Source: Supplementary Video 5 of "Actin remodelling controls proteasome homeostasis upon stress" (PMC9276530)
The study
The authors work with budding yeast (Saccharomyces cerevisiae, BY4741 background) and ask how cells control translation of the mRNAs for proteasome assembly chaperones, such as ADC17, when the growth kinase TORC1 is inhibited with rapamycin. Part of the work examines where ADC17 mRNA lies in the cell relative to the actin cytoskeleton.

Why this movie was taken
It is a live-cell follow-up to images of fixed, phalloidin-stained cells. Red is Abp140-mKate2, used as the marker of actin cables (linear bundles of actin filaments). Cyan is PCP-GFP, a coat protein that binds PP7 stem loops placed in the ADC17 mRNA and so labels that mRNA. No drug treatment is mentioned for this movie. Single panel, both colours merged; Airyscan microscope, cells attached to a dish at 30 °C. 240 frames; the printed clock runs from 00:00 to 01:59, with no units given, probably min:s (about 0.5 s per frame). Scale bar 3 µm.

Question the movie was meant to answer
Where are the ADC17 mRNA signals relative to the actin cable marker in living cells, and how does this change over time, if at all?

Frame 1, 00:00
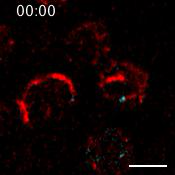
These budding yeast cells carry two reporters: Abp140-mKate2, which binds actin filaments and marks the cables, and PCP-GFP, which gathers on the PP7 loops in ADC17 mRNA. In yeast generally, formins assemble cables from the bud and neck, and type V myosins carry cargo along them, including some mRNAs such as ASH1. Cables turn over within seconds to a minute or so, so a bound mRNA could be carried, held in place or released as they remodel. ADC17 mRNA encodes a proteasome assembly chaperone, and the movie tests whether it stays with actin in living cells, here with no drug treatment mentioned.

At the start, actin is well bundled in two cells. One has strongly labelled cables curving along its cortex; its neighbour has a short, thick bundle inside and weaker Abp140 structures around its edge. In that neighbour, a compact ADC17 mRNA focus sits beside a faint peripheral Abp140 strand, apart from the thick bundle. A much weaker PCP-GFP spot lies just beyond one end of the curved cable. A third cell shows scattered PCP-GFP specks and little cable; those may be mRNA, unbound coat protein or background. Proximity in one frame could be chance; attachment would require the focus and strand to stay together over time.

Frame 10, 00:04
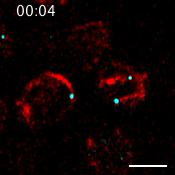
ADC17 mRNA stays close to actin over these four seconds, and the closeness now looks like more than a one-frame coincidence. In the neighbour cell, the lower mRNA focus shifts only about 0.6 µm and remains at the tip of the peripheral strand, which has resolved into a continuous cable. This favours tethering, although slow diffusion in crowded cytoplasm is not excluded.

A second focus appears beside the thick bundle by 00:01, drops out briefly, reappears just past the bundle's end at 00:02 and reaches a thin Abp140 extension of that bundle by 00:03. If it is one particle, most of its roughly 1.3 µm was covered in about 2 s, near 0.7 µm/s. That is slower than the 3 µm/s of myosin V vesicles and within published cable growth rates of 0.3–1 µm/s (PMC4480850), but diffusion could also produce it.

In the other cell, the weak spot beyond the curved cable vanishes, then a bright focus returns at the same cable end, probably after leaving the focal plane. The third cell's specks never settle into a lasting focus, so they are more likely background or unbound coat protein.

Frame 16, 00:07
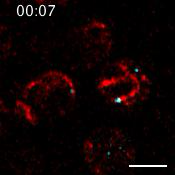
Two ADC17 mRNA foci stay with actin while the cables around them remodel, whereas a third wanders away. In the neighbour cell, the lower focus keeps within about 0.3 µm of the same cable tip. It dims and recovers in place as the thick bundle and peripheral strand come to look like one continuous hooked cable whose bend lies farther inward. In the other cell, the focus remains on the end of the curved cable, shifting about 0.4 µm along it even as Abp140 signal there weakens. Retention while actin changes shape strengthens the case for tethering, though what links mRNA to cable is not visible.

The upper focus steps off the bundle's extension, lingers beside it, then jumps back and forth near the cell edge, about 0.8 µm from its start and with no clear cable beneath it. That irregular path looks more like release and diffusion than motor transport, weakening the earlier cable-flow reading, although a faint or out-of-focus filament could still hold it.

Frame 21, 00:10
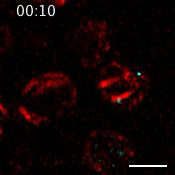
ADC17 mRNA holds its place while the actin beside it rearranges, so it is not simply riding on a cable tip. In the neighbour cell, the lower focus moves only about 0.1 µm, but the Abp140 cable now runs roughly 0.5 µm past it, leaving the mRNA against the cable's flank. The cable may have extended or slid past; the mRNA could bind its side, or be anchored to something nearby, such as the cortex or ER. The hook's bend meanwhile fades, leaving two separate bundles, and the mRNA dims at the end.

The upper focus drops out briefly but otherwise stays within about 0.4 µm, near patchy Abp140 signal without clear overlap. That confinement weakens my earlier reading of release and free diffusion.

In the other cell, the focus disappears by 00:08 and has not returned, as Abp140 weakens at that cable end and a second strand becomes clear inward. Release and drift out of focus remain equally possible.

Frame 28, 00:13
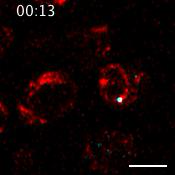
ADC17 mRNA stays put while the actin around it reorganises into a ring. In the neighbour cell, the lower focus regains its brightness by 00:11 and moves only about 0.25 µm. Meanwhile the adjacent cable loses the stretch that had run past it, the thick inner bundle shrinks from about 1.7 µm to a compact patch between 00:11 and 00:12, and by 00:13 Abp140 strands form a nearly closed loop about 2.5 µm across, with the mRNA at its base overlapping Abp140 signal. Severing and new bundling could both contribute, as could filaments tilting through the focal plane; the loop may be cables curving around an organelle such as the vacuole or nucleus, but neither is labelled. A stationary mRNA amid changing actin fits a local anchor or a stable stretch of cable better than motor-driven transport.

The upper focus shifts inward by about 0.3 µm and dims at the end, now next to an Abp140 patch that became clear from 00:12. That hints at contact with actin, but the patch's filament structure is unresolved.

The large cell's strands look more tightly bundled, and its mRNA focus remains absent. In the faint cell above, a short cable appears at about 00:12 and persists.

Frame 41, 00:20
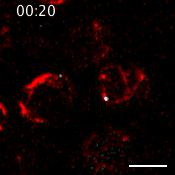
ADC17 mRNA now travels along actin. In the neighbour cell, the lower focus sets off around 00:14 and moves about 1.2 µm one way along the base of the Abp140 ring, overlapping that arc for most of the way, until it stops by 00:18 at a short strand below the compact inner bundle. Its speed, about 0.3 µm/s with almost no backtracking, lies within the 0.2–0.44 µm/s reported for ASH1 mRNA particles and attributed to myosin V (PMC7650813), and near the slower published rates of cable growth, 0.3–0.6 µm/s (PMC4480850). Motor transport and carriage on a sliding cable therefore both fit; diffusion would rarely take so straight a path. This weakens my local-anchor reading: any hold at the old site was temporary. After dimming briefly at 00:18, the mRNA stays with that strand, overlapping strong Abp140 signal.

The upper focus brightens at 00:14, shifts inward by about 0.8 µm toward the ring's outer flank, fades at 00:15 and is then lost, while the ring loosens and actin on that side consolidates into a longer cable. Release and defocus both fit.

In the large cell, the cable tightens, and a weak mRNA focus reappears beside its end at 00:20. Repeated returns there suggest a preferred site, though it may be a different particle.

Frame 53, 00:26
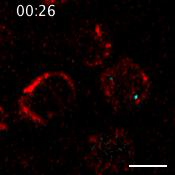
ADC17 mRNA moves together with a compact spot of actin marker while the larger cables nearby come apart. In the neighbour cell, the lower focus creeps about 0.7 µm along the edge toward the inner Abp140 patch by 00:25. The strand beside it shortens until, by 00:24, what remains is a bright Abp140 spot coincident with the mRNA, without a clear link to the larger cables. Short filaments or an actin patch may therefore be enough to accompany it. Gradual retraction with shrinking actin or slow carriage fits these small steps; a particle diffusing freely would not be expected to keep its actin spot. At 00:25 the focus shifts inward off a short strand and dims, and it is lost at 00:26; a dim spot less than 1 µm farther inward may be it.

A second focus appears at 00:21–00:22 where the remnant of the ring meets the outer cable on the opposite side, drops out, and is bright again about 0.7 µm away at 00:26, near an Abp140 patch. Both foci were present at 00:22, so this is probably not the lower focus crossing the cell.

Meanwhile that cell's cables fade to patches, by turnover or defocus. The large cell's cable lengthens around its cortex; faint PCP-GFP flickers on it until about 00:22, then goes.

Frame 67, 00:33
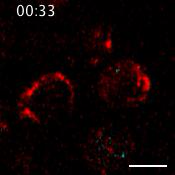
ADC17 mRNA seems to make temporary contact with cables, and a well-built cable does not guarantee its presence. In the large cell, a faint PCP-GFP patch lies on the curved cable at 00:27. A bright focus follows at 00:28, pressed against the cable's inner flank, then moves about 0.25 µm inward by 00:30, opening a small gap while the cable persists. It fades at 00:31, and only a faint spot near the same flank shows at 00:32. Release into the cytoplasm fits, though an unseen filament or loss of focus could also explain it.

In the neighbour cell, the bright focus keeps within about 0.5 µm until 00:29, near the edge actin, then disappears. Actin on that side grows from patches into a long edge cable by 00:32 and a hooked bundle by 00:33, probably by new assembly and bundling. A bright focus shows briefly just inside that cable at 00:31 and is gone again, so even this growing cable does not keep an mRNA in view. A weak spot across that cell persists, drifting about 0.8 µm in 7 s without a clear cable, as slow or confined diffusion would allow.

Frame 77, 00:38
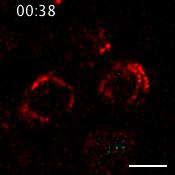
Actin keeps remodelling in both cable-bearing cells while ADC17 mRNA is seen only once, so this interval says more about cable turnover than attachment. The weak mRNA spot in the neighbour cell is gone by 00:34. No PCP-GFP focus follows until 00:37, when a bright one shows for about half a second just inside the inner of that cell's bundles and vanishes. So brief an appearance suggests a particle crossing the focal plane; the empty cables are therefore not evidence against binding, and bleaching need not explain them.

In the large cell, one end of the curved cable bends into an S at 00:35 and straightens by 00:37, perhaps buckling under formin-driven growth or myosin pulling. By 00:38 that cable has split into segments and drawn back from this end by about 0.8 µm, as severing would produce, though tilting could mimic it. The lower bundle meanwhile reaches about 0.8 µm farther.

The neighbour's hook opens into two roughly parallel bundles, and a short Abp140 structure persists on its opposite side from 00:36. The third cell's specks still form no stable focus.

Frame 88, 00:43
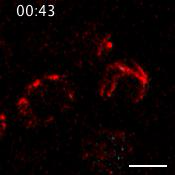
ADC17 mRNA returns to the neighbour cell's actin-rich side and stays near it for about 4 s. A bright focus appears abruptly at 00:38 on the inner of the two parallel bundles, and remains against the inner flank of the merged actin as that bundle's lower stretch fades. It moves only about 0.25 µm until 00:41, flickering out at times, then is back at 00:42 about 0.3 µm along, against the inner flank of a cable branch. Abrupt arrival at full brightness suggests entry into the focal plane. Such small steps fit loose tethering or confined diffusion.

By 00:43 the bright focus is gone, but a weak PCP-GFP spot seen farther along the same actin at 00:42 remains there.

Meanwhile this cell's actin joins into a long arch with two parallel strands down the opposite side, probably through cable growth and bundling, or movement into focus. In the large cell, the curved cable breaks into separate bright segments and the short cable opposite shrinks, consistent with severing and disassembly.

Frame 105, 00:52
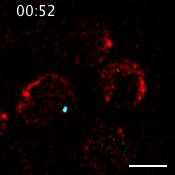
ADC17 mRNA holds its position in the neighbour cell while the actin arch around it breaks up. A bright focus appears on the outer-edge cable at 00:44, overlapping Abp140 signal, keeps within about 0.3 µm for some 4 s and fades at 00:48. The weak spot noted on the arch at 00:43 moves about 0.4 µm, then stays within roughly 0.2 µm through 00:52, flickering in brightness. Meanwhile the arch and its parallel strands become a granular rim by 00:48, and only the outer-edge cable is strongly rebuilt by 00:52. Such confinement despite cable turnover suggests binding to short filaments that Abp140 barely resolves, or to another cortical structure such as ER; free diffusion is less likely.

In the large cell, a bright focus is present by 00:50 and moves about 0.4 µm by 00:52, with no clear cable beneath it. It probably entered the focal plane. On the far side, the cable segments rejoin into a continuous arc without visible mRNA, so cable contact is not constant.

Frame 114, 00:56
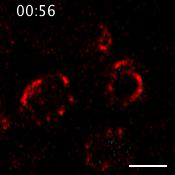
ADC17 mRNA lingers near the edge of the large cell for about 2 s, then is lost while actin beside it becomes clearer. The bright focus shifts only about 0.25 µm between 00:52 and 00:54, and a small Abp140 patch becomes visible roughly 0.4 µm away from 00:53. By 00:55 the mRNA has gone but the patch has brightened, and it remains at 00:56. This revises my reading of a site without actin: short or faint filaments were probably close by, although adjacency is not attachment.

In the neighbour cell, the weak mRNA spot stays within about 0.1 µm until 00:53, then fades, leaving at most a dim speck there at 00:56. The outer-edge cable persists throughout, while the granular inner side narrows to a thin strand and then spots.

Abp140 contrast rises in the neighbour cell over this interval but not consistently in the other cells. That argues for local cable bundling, or tilting within this one cell, rather than a focal shift of the whole field. Loss of the two mRNAs could still be release or movement out of the focal plane.

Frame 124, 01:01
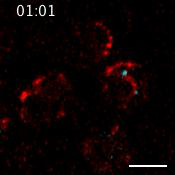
ADC17 mRNA again gathers at cables in the neighbour cell, this time at two sites. A faint PCP-GFP speck beneath the upper cable at 00:56 moves only about 0.4 µm in 5 s. It flickers, then is bright by 01:01 in the narrow gap between that cable and the end of the outer-edge cable. Over the same period the upper cable lengthens from about 1 to 2.5 µm, probably by assembly and bundling. mRNA that stays put while actin extends past it fits loose tethering or trapping between cables better than riding on a growing tip.

A second focus appears at 00:59 against the outer flank of the outer-edge cable. It drops out, and a focus at 01:01 sits about 0.6 µm inward, at the lower end of that cable, which has itself shifted inward. If it is one particle, the two may have moved together.

The large cell's curved cable breaks into segments, without visible mRNA. Because its actin weakens while the neighbour's upper cable grows, a shared focal shift alone explains these changes poorly.

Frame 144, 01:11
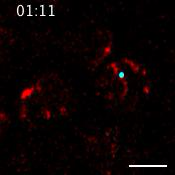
ADC17 mRNA makes another long stay at actin: in the neighbour cell, the focus between the two cables keeps within about 0.4 µm for 10 s while both cables reorganise. The lower cable's far end swings inward by about 0.9 µm, yet its near end remains against the mRNA, as if pivoting there. The upper cable shortens and breaks up by 01:08; by 01:10 a short piece abuts the mRNA from the other side, with a separate arc farther out. Following a shared junction through this remodelling favours tethering over free diffusion, perhaps at a site that also anchors cable ends, though the link remains unseen.

The focus dims at 01:05, then is much brighter from 01:06, through better focus or clustering of several mRNAs; new transcription would be an unlikely cause in seconds.

The second focus is about 0.5 µm off the cable by 01:03 and lost by 01:04, which weakens my suggestion that it moved with actin. In the cell above, the long cable shrinks to a short bundle by 01:05, while the large cell's segments consolidate into one thick bundle without visible mRNA.

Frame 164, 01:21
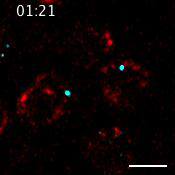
ADC17 mRNA passes from one cable to another in the neighbour cell without losing its place near actin. Its focus parts from the lower cable by 01:13, leaving a gap of about 0.5 µm, then moves outward about 0.9 µm by 01:18 while that cable fades. It meets the outer arc at 01:16, returns about 0.4 µm inward by 01:20, and sits against the inner flank of the now continuous arc, which is patchy again at 01:21. My idea of a site anchoring the lower cable's end therefore looks weaker. The slow, reversing path suits brief binding with handover between cables, or diffusion confined near the cortex, better than steady motor transport.

In the large cell, cables spread from the thick bundle into a ring of strands by 01:18, probably by assembly, though better focus could contribute. A faint mRNA spot appears just outside that ring at 01:16, flickers in place, and by 01:21 a bright focus lies about 0.6 µm away beside weak Abp140 patches. The flicker suggests movement through the focal plane, and attachment is unproven.

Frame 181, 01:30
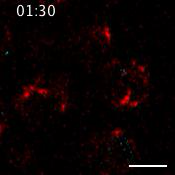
ADC17 mRNA behaves differently in the two cable-bearing cells, which argues for intermittent contact with actin rather than permanent attachment. In the neighbour cell, the bright focus slips inward by about 0.7 µm between 01:21 and 01:28, leaving the arc's inner flank. The arc meanwhile strengthens into a long hook along the far edge, about 1 µm or more from the mRNA. The focus neither follows that growth nor moves far, so confined diffusion or hold by a faint filament or another structure fits better than firm cable binding. It shifts back by about 0.5 µm by 01:29, and at 01:30 only a dim speck remains there, probably from defocus, as the hook breaks up and a lower bundle thickens.

In the large cell, a focus shifts about 0.8 µm along the edge by 01:23, then about 1 µm inward by 01:24. It drops out, and a bright focus shows at the inner cable's tip at 01:27. After a further dropout, a focus is bright again at 01:29, within about 0.2 µm of the same tip, and disappears at 01:30. If it is one particle, its changing direction suggests diffusion followed by capture at a cable end; two appearances at one tip make a chance overlap less likely, though the dropouts leave identity open.

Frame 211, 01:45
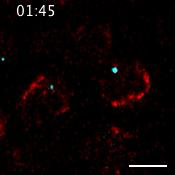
ADC17 mRNA settles again at a small actin site in the neighbour cell, away from its largest cable. The dim speck brightens within a second almost in place, supporting defocus over release, flickers, and moves about 0.5 µm by 01:35 to the end of a short Abp140 strand at the cell edge. It then keeps within about 0.25 µm for 10 s while that strand shrinks to a patch, still touching the mRNA through 01:42 and only faint beside it at 01:45. This fits capture by a cable end or short filaments, perhaps with a cortical anchor.

On the opposite side, lower bundle and edge patches join into a long arc by 01:40, probably by assembly and bundling, yet the mRNA is not drawn to it.

In the large cell, a weak mRNA spot lingers within about 0.3 µm from 01:30 to 01:34 near the end of the inner cable, then goes as the cable turns granular by 01:37. The cable reforms along the cortex by 01:45; an mRNA focus, bright at 01:44 and weaker after, has appeared about 1 µm from its tip. Another focus, in a cell at the field's edge, wanders by up to about 0.9 µm and from 01:38 settles within 0.3 µm; too little of that cell is in view to judge its actin.

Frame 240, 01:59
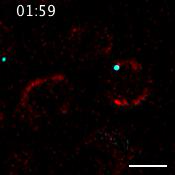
ADC17 mRNA ends the movie still held at its site in the neighbour cell, where the bright focus keeps within about 0.25 µm, extending its stay there to about 24 s, the longest seen. Its Abp140 patch is barely visible for much of this time, yet by 01:59 the focus lies at the end of a faint arc along that edge. Abp140 has dimmed by about half in the main cells since the start, probably by bleaching, so faint filaments are now easily missed. Free diffusion would rarely give such confinement; faint filaments or a cortical anchor fit better. The endocytic protein Ede1, which recruits this mRNA to cortical actin patches under stress (PMC10792233), is one candidate for an anchor, cortical ER another; neither is labelled. The focus dims at 01:57 and recovers in place, probably through defocus. The opposite cable meanwhile shrinks from nearly 5 µm to about 1 µm by 01:52 and partly regrows or returns to focus by 01:59, without moving the mRNA.

In the large cell, the focus flickers for about 10 s within roughly 0.5 µm, just beyond the cable's tip, which it appears to touch at 01:47. It is bright from 01:50, shifts about 0.45 µm inward, fades at 01:55 and is lost, while the cable becomes a long smooth arc.

Overall, the movie supports repeated, reversible association with actin, but does not show what links mRNA to cable.

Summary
Actin cables in these yeast cells continually reorganise, and ADC17 mRNA particles make repeated, temporary contact with them. At 00:00, an mRNA focus sits beside a peripheral Abp140 strand in the neighbour cell. It holds there until about 00:14 while that actin rearranges into a ring, then moves about 1.2 µm along the ring's base in 4 s and keeps company with a compact Abp140 spot until 00:25. mRNA foci are then often lost, probably in part through defocus, while cables fade, regrow and form arches (00:33–00:43). From about 01:01 to 01:11, a bright focus stays between two cables as both reorganise. It then meets an outer arc, but leaves it by 01:28. From 01:35 to 01:59, a focus, perhaps the same one, remains near a small actin site while the opposite cable shrinks and partly returns. In yeast generally, formins build cables and severing dismantles them; this turnover would make cable contacts short-lived unless mRNA rebinds or has another anchor.

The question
The movie answers partly. ADC17 mRNA foci often lie at cable ends or flanks, and from 00:14 to 00:24 one overlaps strong Abp140 signal. In the first minute, about nine in ten foci have actin within 0.5 µm, against roughly half of control positions in the same cells; in the second minute the difference largely disappears, as Abp140 dims by about half in the main cells, probably by bleaching. Foci keep within about 0.4 µm for up to 24 s while actin remodels (00:00–00:14, 01:01–01:11, 01:35–01:59). Contacts change: a focus moves along an arc (00:14–00:18), and another leaves an arc that keeps growing (01:21–01:28). Strong cables can lack a visible focus (00:34–00:36). I read this as reversible association, in line with the strong cable association reported for this mRNA in fixed cells (PMC10792233). One optical plane, few particles, uncertain identity between appearances and no control mRNA leave the nature of any link unresolved.

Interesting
First, a focus holds position while visible actin beside it nearly disappears (01:45–01:59). Faint bleached filaments, an Ede1-marked endocytic site or cortical ER could hold it. Confidence in the confinement is high, in any anchor low. Three-colour imaging with Ede1 or an ER marker, plus latrunculin, would test this.

Second, the neighbour cell's focus brightens strongly at 01:06 and foci are bright again at 01:11 and 01:59. Several mRNAs may cluster, though focus could explain it; confidence is low. Fast z-stacks with single-mRNA intensity calibration, and smFISH to check that tagged RNA is intact, would decide.

Third, the one clear run along actin (00:14–00:18) is nearly straight at about 0.3 µm/s, matching speeds reported for ASH1 mRNA particles (PMC7650813) and slow cable growth (PMC4480850). A motor or a sliding cable could drive it; confidence that it is directed is moderate, from a single case. Tracking many particles with marks on the cables, then repeating in formin and *myo4* or *myo2* conditional mutants, would separate these.

